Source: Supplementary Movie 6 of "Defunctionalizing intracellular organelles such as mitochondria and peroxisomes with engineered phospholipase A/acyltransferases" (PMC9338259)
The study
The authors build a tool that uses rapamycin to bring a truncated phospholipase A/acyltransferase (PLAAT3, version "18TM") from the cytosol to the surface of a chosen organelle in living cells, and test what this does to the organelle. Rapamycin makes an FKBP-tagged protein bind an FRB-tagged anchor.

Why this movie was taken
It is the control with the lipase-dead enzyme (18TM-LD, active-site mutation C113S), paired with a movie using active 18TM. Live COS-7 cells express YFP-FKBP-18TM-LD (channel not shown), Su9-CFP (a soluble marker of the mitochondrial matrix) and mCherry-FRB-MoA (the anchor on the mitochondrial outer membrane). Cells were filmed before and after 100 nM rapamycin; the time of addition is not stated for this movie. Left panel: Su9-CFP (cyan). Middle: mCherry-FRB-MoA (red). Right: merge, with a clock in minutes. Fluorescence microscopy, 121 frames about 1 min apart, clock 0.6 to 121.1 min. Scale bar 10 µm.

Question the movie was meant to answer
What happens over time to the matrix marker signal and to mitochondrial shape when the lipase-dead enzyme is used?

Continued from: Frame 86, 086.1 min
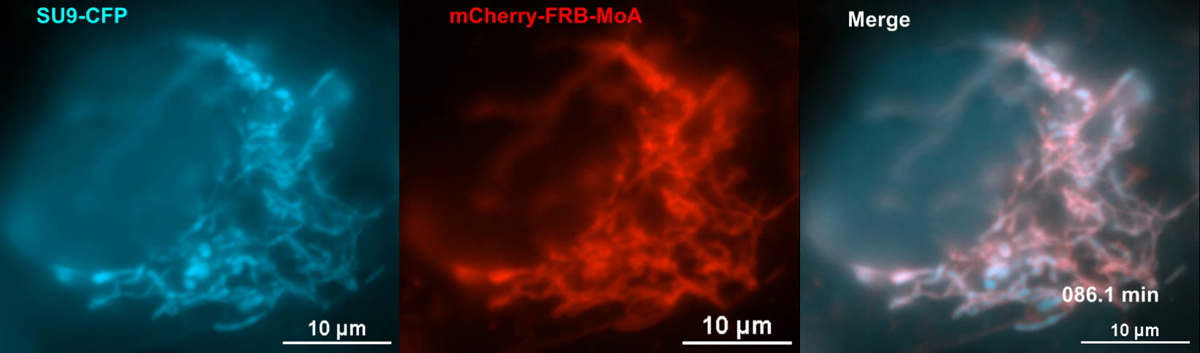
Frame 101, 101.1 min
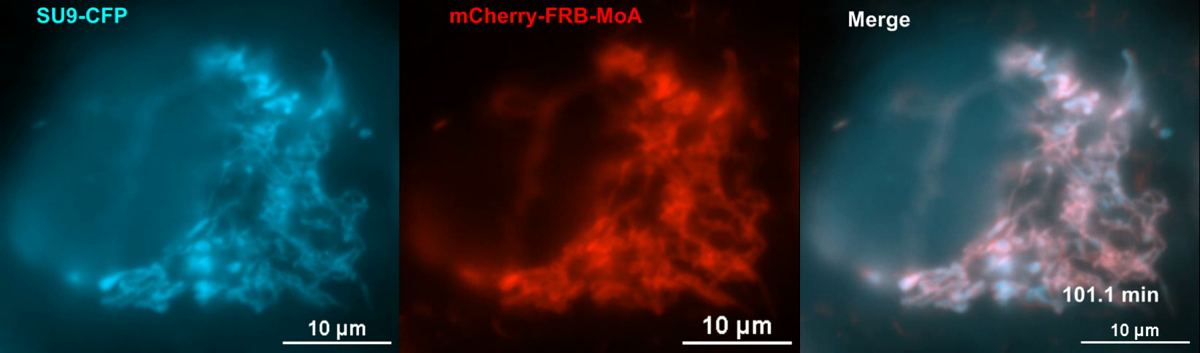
The mitochondria keep and elaborate the fine bridge between the upper and lower inner groups while still holding their matrix protein. The beaded strand seen at 86 minutes is a thin, taut tubule by 93 and bows by 96. At 99 a second strand beside it encloses an elongated loop, still partly visible at 101. Tubule extension and fusion could build this, though two crossing tubules would look alike. The neighbouring outer knot broadens into an arc around 91 to 93 minutes and gathers again by 96 to 99.

The network's edge mostly draws in. Thin tubules below the cluster retract or leave focus by 96 minutes, and the upper strand beside the probable nucleus shortens into thick, curled bodies by 99. One thin tubule still points outward at the upper periphery from 89 minutes. Small separate bodies appear beyond the cluster from about 96, perhaps detached mitochondria, but their origin is not visible.

Su9-CFP stays concentrated in the mitochondria, and CFP over the probable nucleus shows no clear rise, so this shortening still occurs without evident matrix release.

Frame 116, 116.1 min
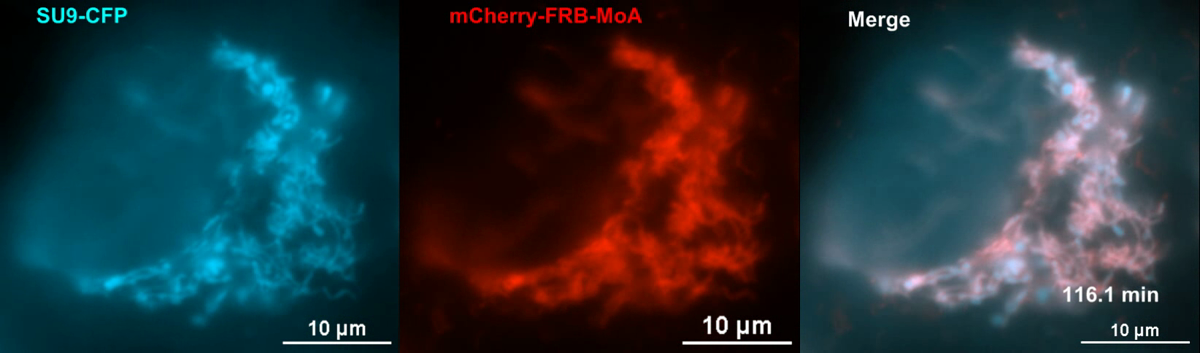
The mitochondria contract into a more compact network with short, curly edges, while their matrix protein stays in place. Loose knots beside the upper edge of the probable nucleus gather by 106 minutes and form a thick, curved band by 111 to 116. The peripheral tubule next to it still points outward to about 114, then shortens into compact bodies rich in Su9-CFP by 116. Long tubules at the outer corner likewise give way to short, wavy ones. Reduced outward pulling, retraction and some fission could each contribute.

The fine strands bridging the inner groups dwindle to one curved tubule on the nuclear side, clear at 108 to 109 and faint by 116. Outward extension has not stopped, however. Below the cluster, a round body rich in Su9-CFP but poor in anchor stands out from 103 minutes, and a tapered tubule reaches out beside it by 109; both last to 116. Along the nucleus's lower edge, a strand sharpens out of haze at 107 to 114 and blurs again by 116, more like a shift in focus than growth.

Small bodies beyond the outer edge remain until about 108, one roughly 3 µm from the nearest visible mitochondria, so detachment for some ten minutes is likely, although a link outside the focal plane is possible. CFP over the probable nucleus shows no clear rise, so this shortening also comes without evident matrix release.

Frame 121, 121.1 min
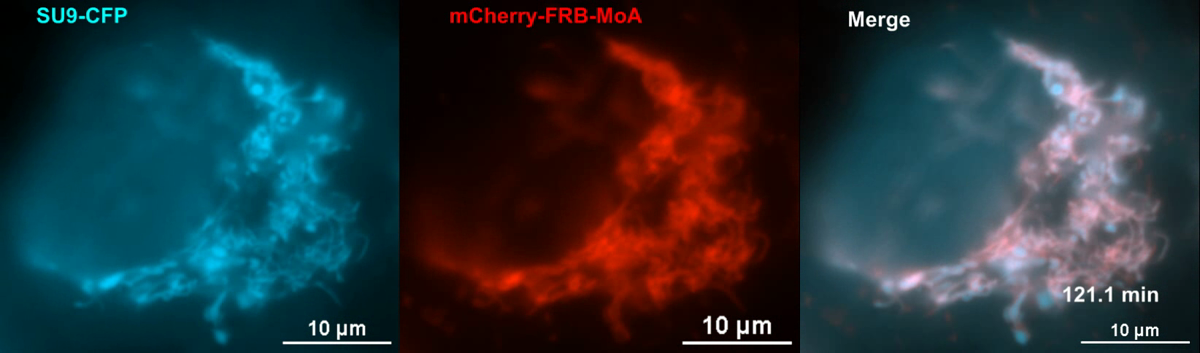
The mitochondria begin to extend again from the compact state seen at 116 minutes, and they finish the movie still holding their matrix protein. The thick band beside the probable nucleus draws its blunt end into a taper by 120 to 121 minutes. Lower in the same band, mCherry-FRB-MoA outlines a ring from 117 minutes onward around a Su9-CFP-rich spot, either a rounded mitochondrion with intact compartments or a curled tubule around one. A fine strand spans the gap between the upper and lower inner groups again from about 118 minutes, so that link keeps re-forming. Below the cluster, the tapered tubule shortens at 117 and is drawn out again by 120 to 121, when the round Su9-CFP-rich body lies at its tip, probably pulled out by motors.

Over two hours this cell shows reversible remodelling, without lasting fragmentation. Diffuse CFP over the probable nucleus does not rise and, relative to the mitochondria, ends about a fifth below its starting level. If 18TM-LD was recruited, which these channels cannot show, its presence without catalysis did not evidently release matrix protein.

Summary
In this COS-7 cell, presequence-driven import fills the matrix with Su9-CFP, while mCherry-FRB-MoA sits in the outer membrane and offers a rapamycin-dependent docking site for lipase-dead 18TM. The mitochondria surround a probable nucleus and start as a mixture of tubules, loops and rounded bodies (0.6 min). They then remodel continually. Long tubules straighten toward the periphery by 12 min, kink into a mesh by 19 min, split into inner and outer groups at 31 min and are re-bridged by 39 min. A tubule linking the upper and lower inner groups from 31 min is lost by 49 min, and later links there come and go. Near the lower edge, short, thick forms return by 61 min and thin tubules dominate again by 75 min. From about 96 min the network's edge draws in, leaving a compact, curly network by 116 min that begins to extend again by 121 min. Motor transport, fission and fusion probably drive these changes, although shifts in focus account for some. Su9-CFP stays concentrated in mitochondria throughout.

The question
With the lipase-dead enzyme, the matrix marker stays in mitochondria, and their shape changes repeatedly without lasting fragmentation or general swelling. Diffuse CFP over the probable nucleus, relative to mitochondrial CFP, falls from about 0.60 in the first ten minutes to 0.46 in the last ten. In the paired active-18TM movie (Movie 5), mitochondria have rounded into small spheres by about 8 to 11 min, and the same measure climbs from about 0.23 at 30 to 40 min to 0.83 at the end, so a large leak would have been seen here. The movie answers partly: it does not show that 18TM-LD reached the mitochondria or when rapamycin was added. Each condition is one cell, display scaling limits absolute intensities, and bleaching or the existing diffuse signal could hide slow leakage. The network is somewhat more compact at the end, so shape is not wholly unchanged.

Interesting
1. Some mitochondria are rich in Su9-CFP but poor in anchor. They make up roughly a tenth of the bright Su9-CFP spots in frames sampled from 3.6 to 121 min. Anchor insertion may vary, so recruitment could be uneven. I am moderately sure of the difference, less of its cause. Simultaneous two-colour imaging with an endogenous outer-membrane marker and the enzyme channel would test this.

2. Su9-CFP is beaded along strands where mCherry-FRB-MoA looks more continuous (7 min, and 12 to 19 min, where the beads partly draw out again). The inner compartment may constrict reversibly inside an intact outer membrane, as seen before division in neurons (PMC5472732), or small mitochondria may lie end to end. Confidence is low. Super-resolution imaging of both membranes, with matrix photobleaching and Drp1 loss, could separate these.

3. The network compacts late (about 96–116 min), but modestly: the area it spans falls by about 5 to 12%, probably an underestimate because tubules run out of view early on. The outline of the probable nucleus also shifts about 2 to 3 µm toward the cluster, so movement or rounding of the whole cell could contribute, as could light stress, reduced outward transport or rapamycin acting through mTORC1. In other cells mTOR inhibition lowers the fission factor MTFP1 and hyperfuses mitochondria (reviewed in PMC12477198), so the drug is not an obvious cause. I am fairly sure of the compaction, unsure of its cause. Vehicle, lower-light and mTOR-sparing rapalog controls, with cell outline and microtubules labelled, would test it.

